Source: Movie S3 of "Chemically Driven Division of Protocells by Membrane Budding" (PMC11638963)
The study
The authors make cell-free protocell models, vesicles of a succinic-acid-based fatty acid (C10, 2-decen-1-yl-succinic acid), and test how they respond to a chemical fuel, the carbodiimide EDC. EDC converts C10 into an oily anhydride, which is unstable in water and hydrolyses back to C10. There are no living cells and no proteins.

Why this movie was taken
It is the low-fuel condition, with less EDC than in the preceding movies (10 mM rather than 23 mM). Multilamellar vesicles: 65 mM C10 in 200 mM MES buffer, pH 4.94. Confocal microscopy, single panel. The dye is Nile Red (2 µM), which labels membranes and oil and fluoresces more strongly in oily phases than in lipid bilayers. Colours appear to be a false-colour intensity scale (dark blue low, through red to yellow high); no key is given. Printed clock 3.32 to 30.20 min; its zero is presumably EDC addition, but this is not stated, nor whether the digits after the point are seconds or decimals. Scale bar 50 µm.

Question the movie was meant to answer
What happens, if anything, to the brightness, shape and surface of multilamellar vesicles over time after a small amount of fuel?

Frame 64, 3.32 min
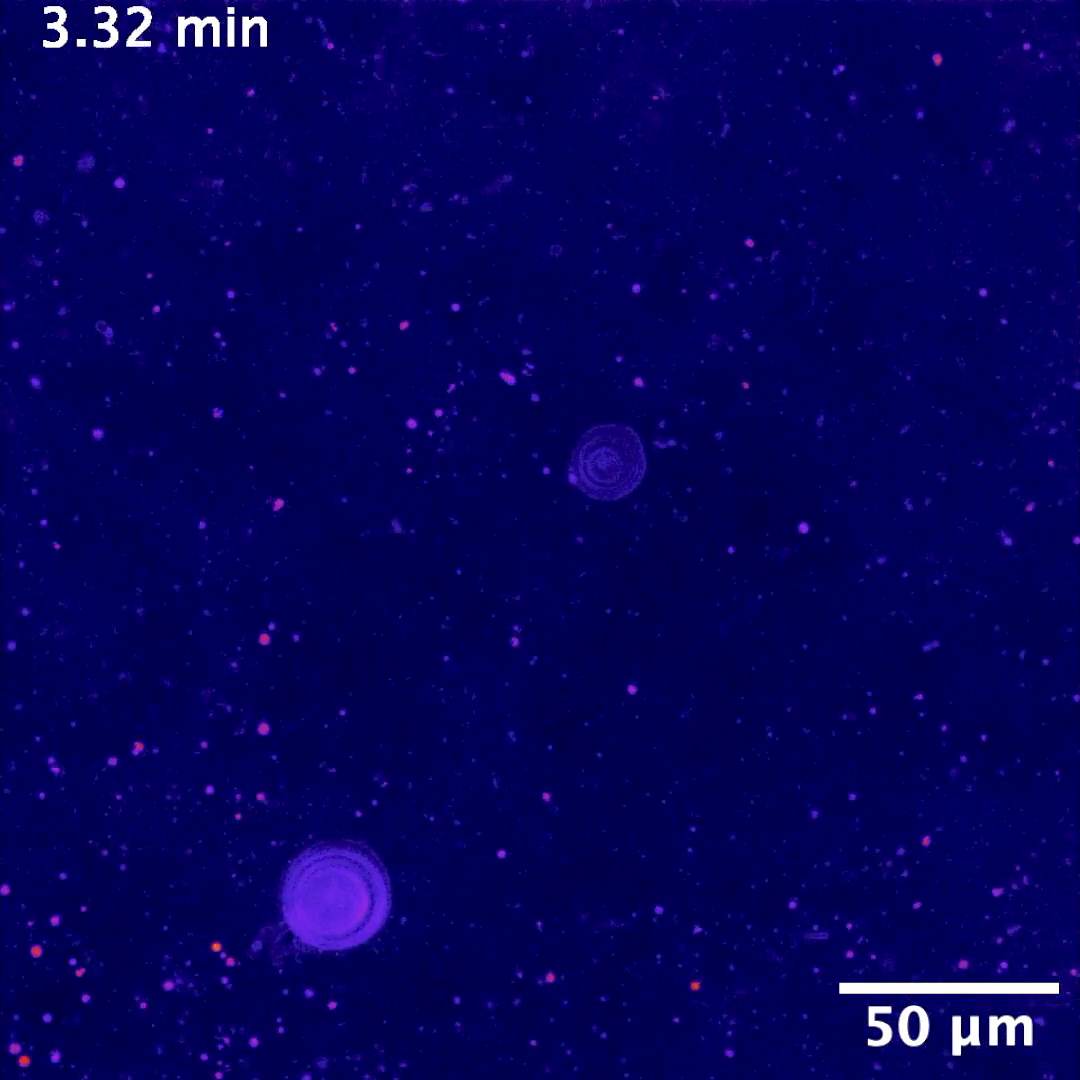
C10, a single-tailed amphiphile with a succinic acid headgroup, assembles into bilayers here, probably because near pH 4.9 its charged and protonated acid groups coexist and can hydrogen-bond. EDC closes the two acids of a headgroup into an anhydride, which removes the charge and turns a membrane-former into an oil; water then reopens it to C10. With 10 mM EDC against 65 mM C10, at most about 15% of the amphiphile can be converted, so the experiment asks whether multilamellar vesicles can take up and clear this modest oil load, and whether their brightness, shape or surface changes meanwhile.

At 3.32 min both large vesicles are intact and nearly round, about 25 and 17 µm across, and their concentric shells show bilayer stacks separated by thin, dye-poor water layers. Faint, lacy membrane already lies beside the larger one, so its surface is not bare at the start. That vesicle holds much more Nile Red, especially in its core; the smaller is faint throughout. Tighter lamellar packing, early anhydride or a different focal depth could each explain this. The strongest signals come from scattered micrometre-sized particles, possibly oil droplets, or small dense vesicles. If the clock starts at EDC addition, conversion is probably already under way, so this is not an unfuelled baseline.

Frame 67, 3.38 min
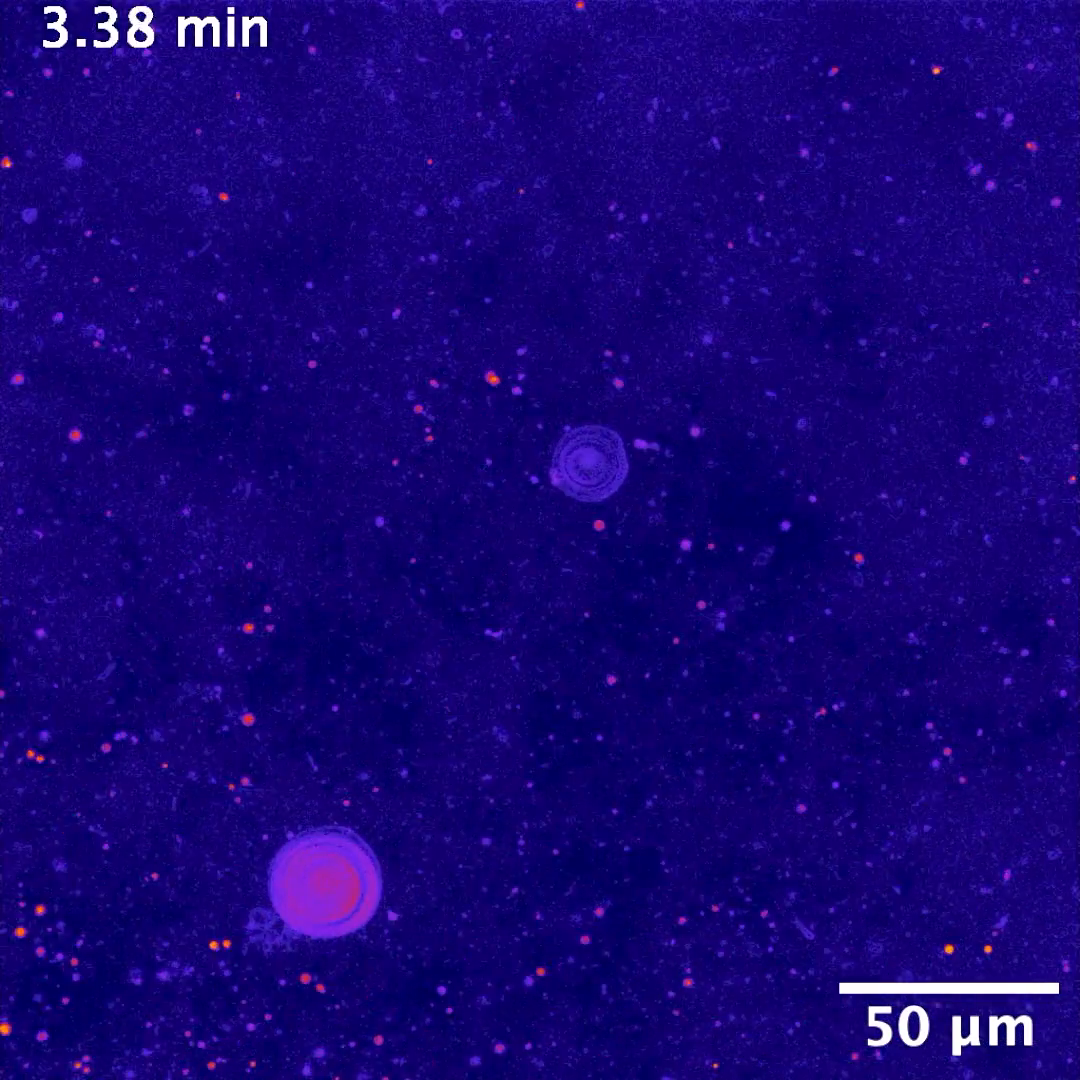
Nile Red emission rises everywhere within about 4 s, and by a similar proportion in every structure: about a third in the larger vesicle, and 40–50% in the smaller vesicle, the particles and even the water between them. EDC chemistry should favour acid-rich membrane over the medium, so a focus or detector change probably explains most of this step, and it cannot be read as anhydride forming in seconds. The inner side of the larger vesicle that was already brighter remains so, which may mean uneven packing or oil between shells.

The membrane beside the larger vesicle now resolves into a cluster of small loops and rings. They are thin-walled, as one or a few bilayers would be, and could be outgrowths of its outer shells or loose membrane stuck to them. Because loops are present this early, they may have formed within the first minutes of fuelling or before any fuel was added.

Neither large vesicle has clearly changed size or lost its roundness, and the smaller one keeps its separate lamellae, so any anhydride formed so far is being accommodated without visible disruption.

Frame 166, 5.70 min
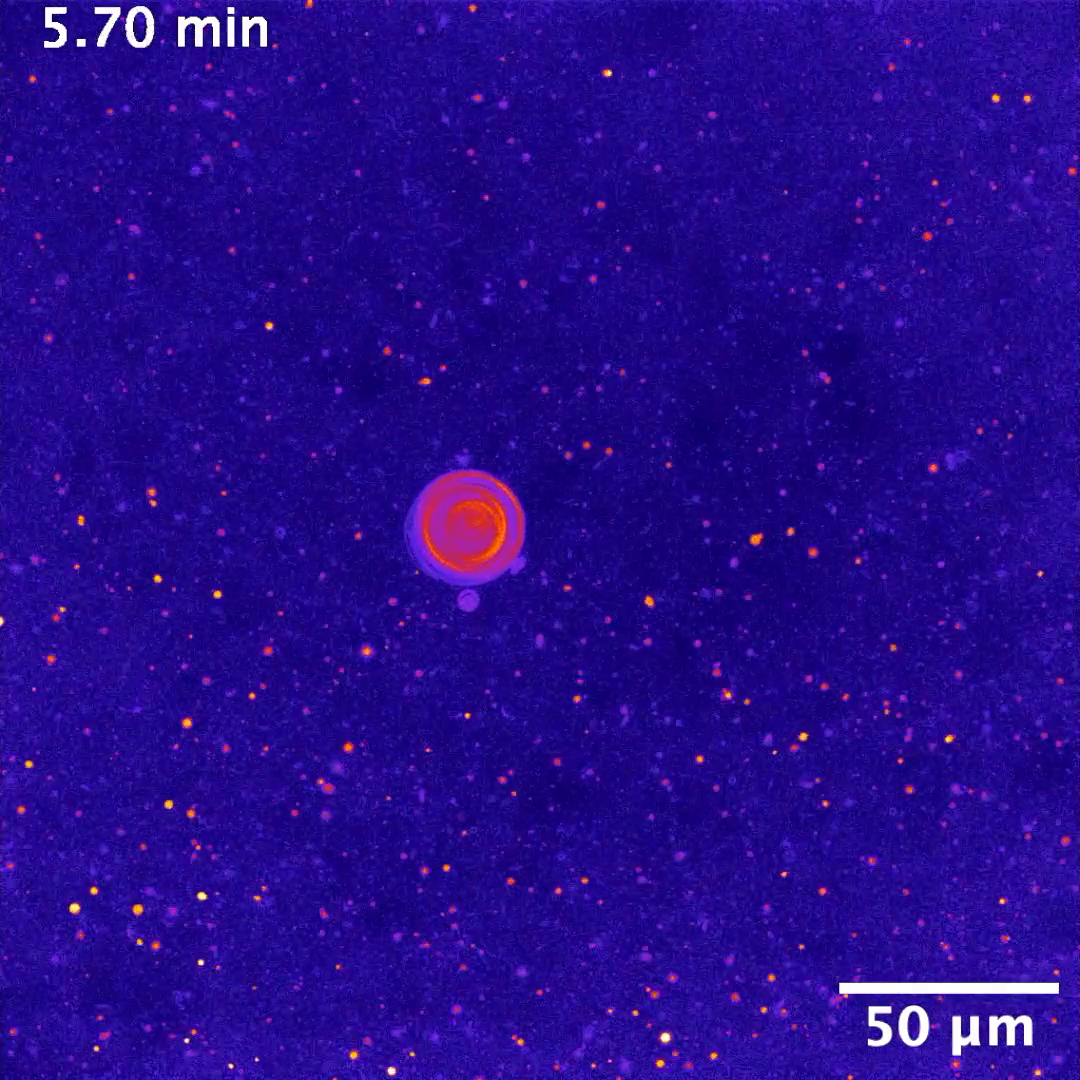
The larger vesicle brightens quickly and then partly fades. Its interior Nile Red signal nearly doubles by about 3.75 min while the medium rises by only half, as a short-lived anhydride load would predict, then falls by roughly a fifth by 4.1 min and recovers slightly by 5.70 min. The core and one arc of shells carry the peak, and the brightest region later moves between core and arcs, so rotation or a changing optical section contributes.

Its outline also changes briefly. From about 3.66 to 3.9 min one side flattens and a corner bulges while the vesicle is carried some 65 µm in 40 s, and by 4.4 min it is round again. Flow pushing on a soft, fluid stack could do this, as could an uneven local load of oil; either way the lamellae recover.

Thin loops and rings stay beside it throughout, several on one flank and one on another near 4 min. They travel with it, so some are probably attached. By 5.70 min the body is a round onion about 26–27 µm wide.

Particles look brighter at 5.70 min, but the medium is momentarily noisier too. The smaller vesicle faded as it drifted and probably left the focal plane; nothing shows it dissolving or bursting.

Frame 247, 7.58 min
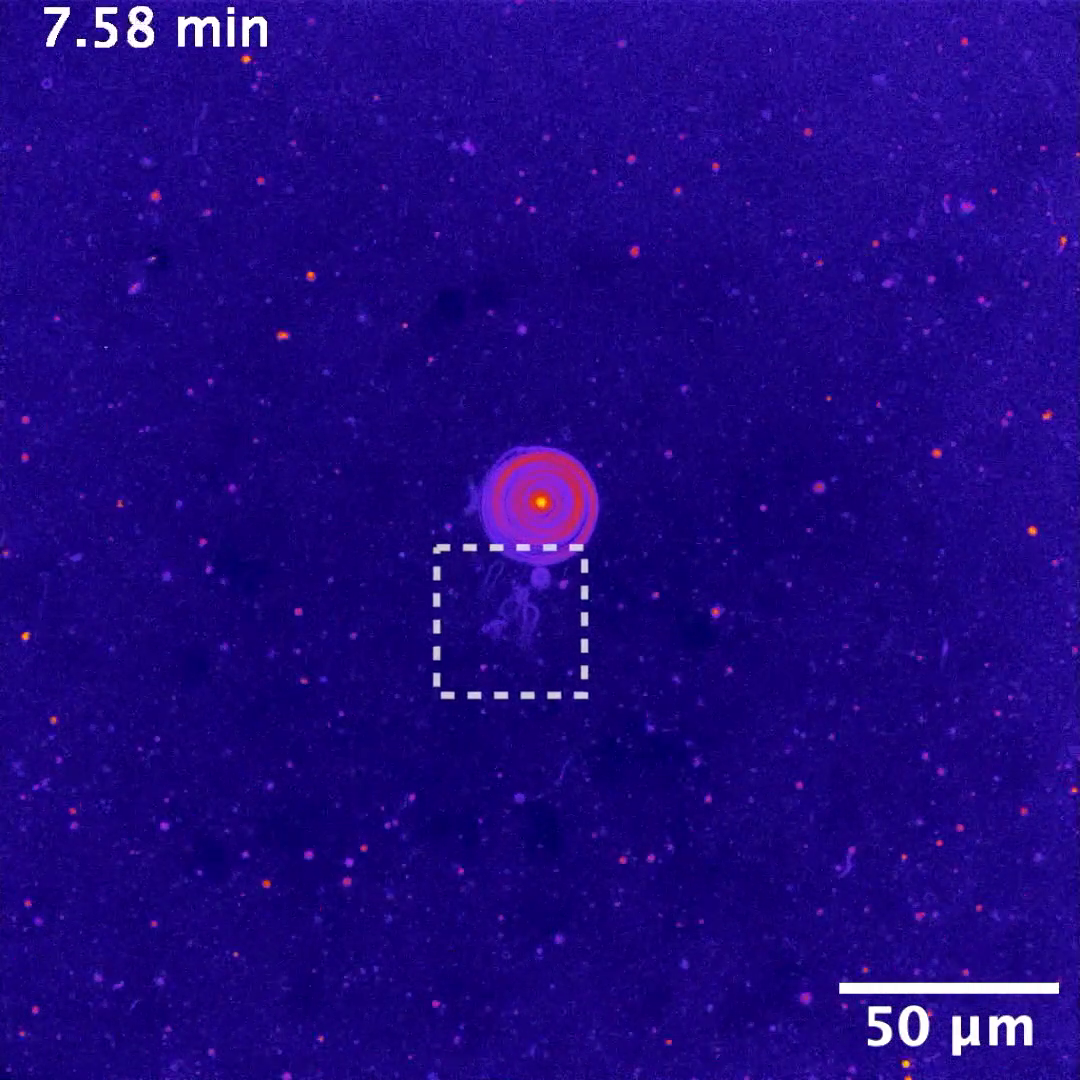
The large vesicle now trails longer membrane loops without coming apart. Loops have lain beside it since the first minutes, so this is an extension or clearer view of an existing fringe rather than its beginning. From about 6.5 min thin loops and ring-like profiles hang from one side; by 7.2 min one is long and narrow, and at 7.58 min a tangle reaches nearly 20 µm out. The loops travel with the drifting vesicle, so they are probably tethered, and their faint signal suggests one or a few bilayers rather than oil. My guess is that anhydride hydrolysing back to C10 gives the outer shells more area than their enclosed volume needs, and flow draws the slack outward. Similar free threads appear in the medium, so capture of loose membrane remains possible.

The body stays round at about 27 µm. Its shells dim by roughly a tenth from just before 6 min, while the medium stays nearly level apart from its momentary noise at 5.70 min. That fits anhydride being cleared, although a small section change could add to it. A compact bright core has persisted since about 6 min, perhaps retained oil or densely packed membrane now in the optical section.

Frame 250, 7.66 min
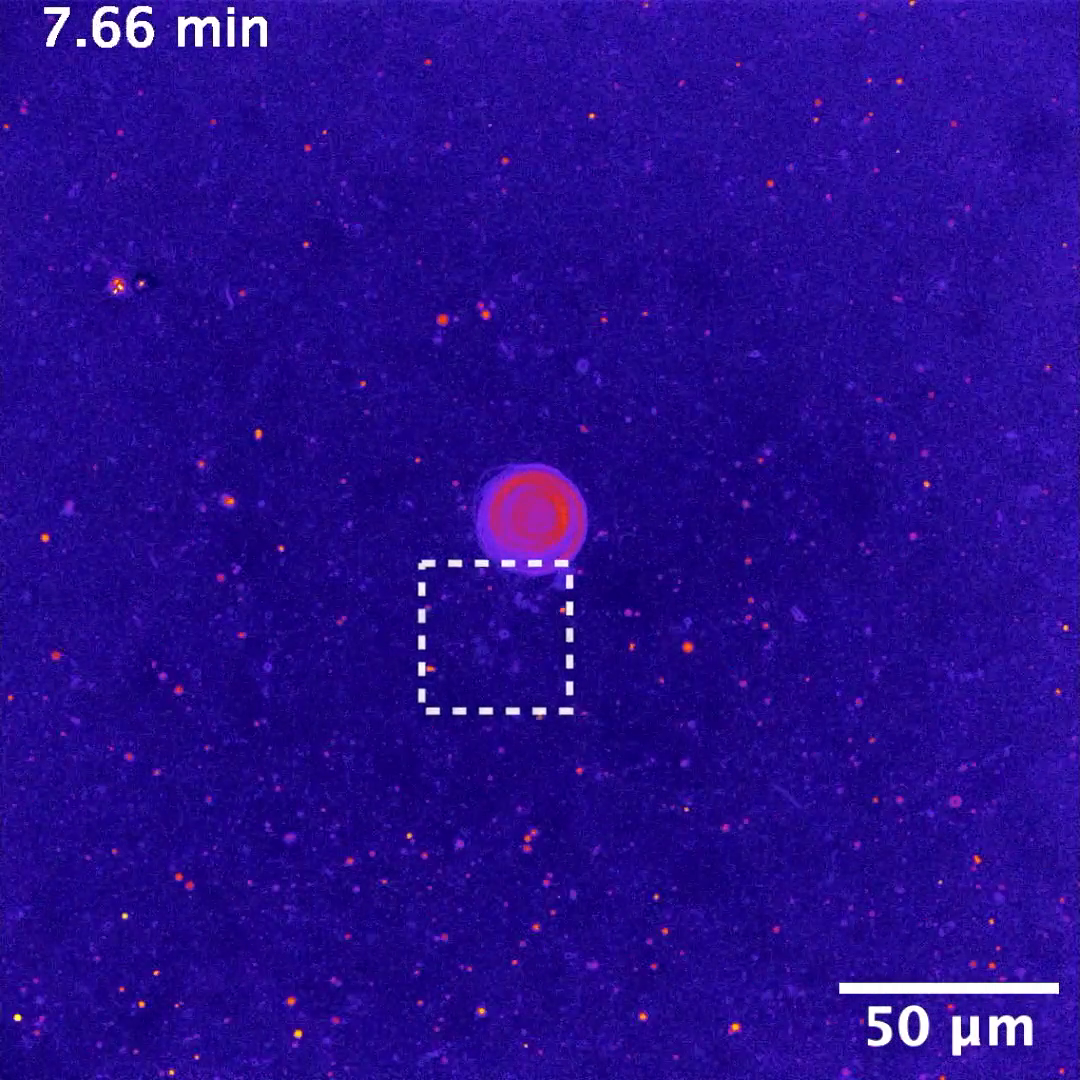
Over these roughly 5 s (a reading of 7.66 means the clock's digits are decimals), the optical section through the vesicle probably changed more than its chemistry did. The compact bright core disappears, the vesicle's cross-section narrows from about 27 to 25 µm, and almost every surrounding particle is replaced by others. A section slightly off the equator would explain all three, whereas anhydride hydrolysis should not remove particles and bring in new ones. The earlier core was therefore probably a small dense inclusion, and its loss is not evidence that oil has been cleared.

The long tangle is no longer visible, leaving only faint wisps and a small ring near the vesicle. The membrane may have left the section, detached or broken into small vesicles, but no pinching is seen. Thin outer lamellae stand slightly away from the body on one side, which fits slack in the outermost bilayers, while the inner shells remain stacked and Nile Red-rich.

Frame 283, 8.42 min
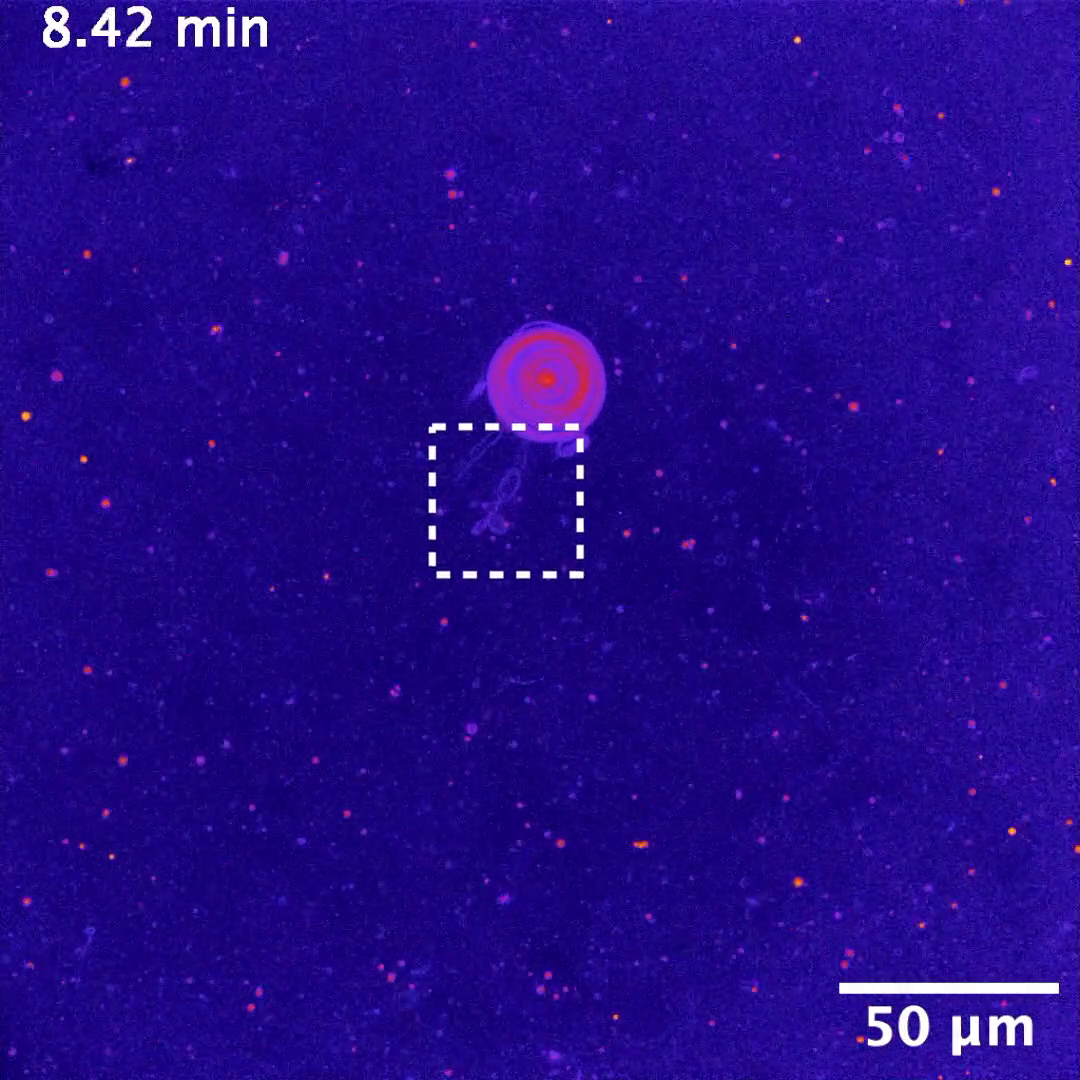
The vesicle is still putting out membrane from its surface, now at more than one place, while its body remains a stacked onion. The compact core and the full width of about 27 µm are back by 7.80 min, which supports a changed optical section at 7.66 min, and the tangle reappears with them, so it had probably left the section rather than detached.

The protrusions follow the vesicle as it drifts, strengthening the case for tethering. They first show as separate rings, then as connected loops, and by 8.42 min as one narrow loop beside a beaded strand reaching a little over 20 µm out. Beads on a strand resemble pearling, in which a membrane tube under tension breaks into swellings, but a folded tube crossing the section would look similar. A second projection appears on one flank from about 7.9 min, and a small bulge near the tangle by 8.28 min.

Several sites of slack with no shrinkage of the body suggest excess area confined to the outermost bilayers, perhaps from C10 regenerated there. Nile Red shows no clear trend, so oil clearance cannot be judged.

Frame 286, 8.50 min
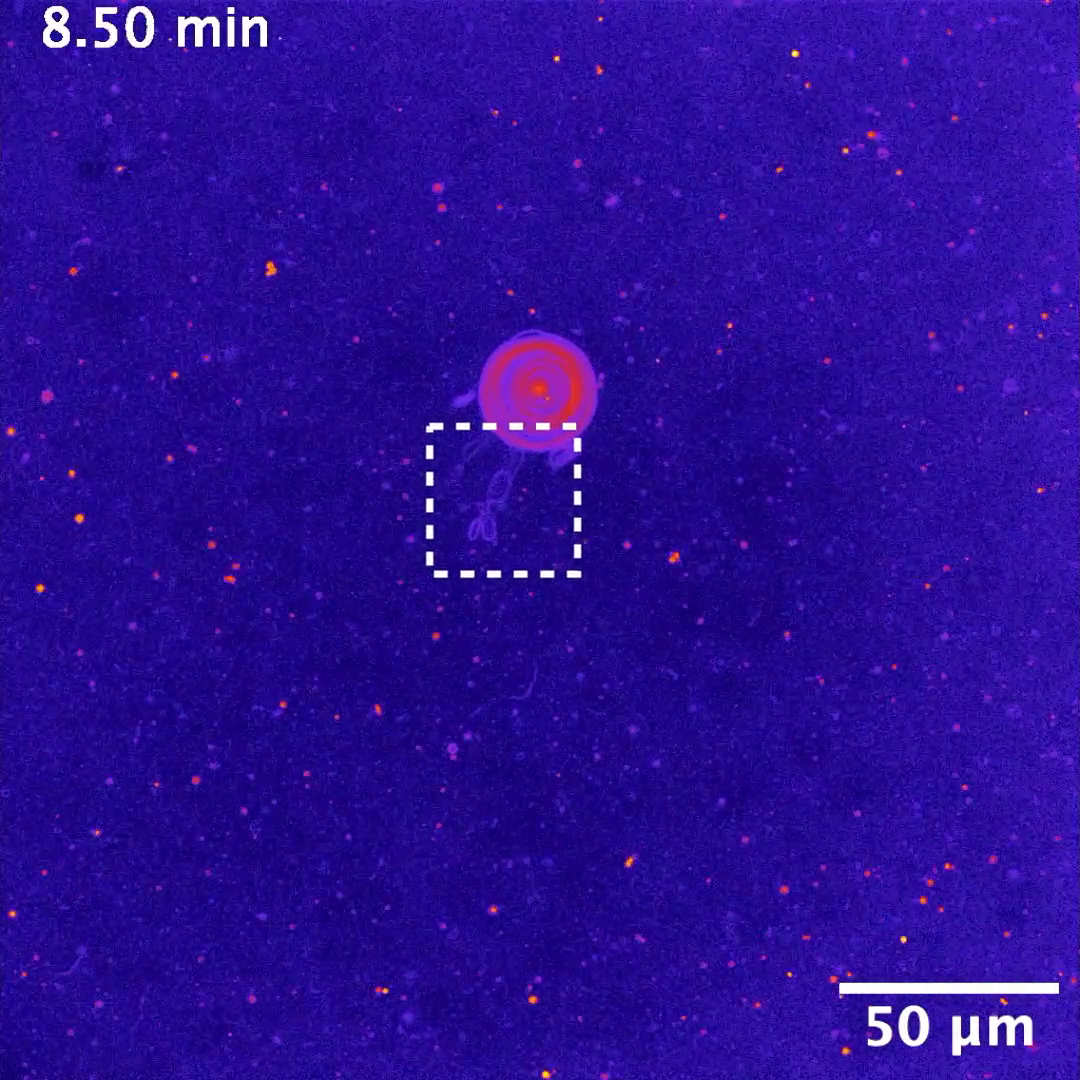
The strand coming off the vesicle now resolves into hollow membrane compartments, which favours inflated or pearled tubules over oil. An elongated ring with a dye-poor, probably watery, interior is joined to the body by two faint lines, likely the walls of a tubular neck. Beyond a narrow waist, the former beads appear as a pair of loops. They could still be folds of one tube cut by the section, and their sharper outlines in 5 s are probably movement into focus rather than growth.

The vesicle shifts about 2–3 µm, and the strand follows sideways but not fully along its length, so the link seems flexible rather than taut. That weakens tension as the cause of the beads and suits excess membrane area better. The long narrow loop beside it is now shorter and curved, while the bulge and flank projection persist.

The body stays round at 27 µm. Its shells brighten slightly, but so do particles and medium, so new oil cannot be inferred.

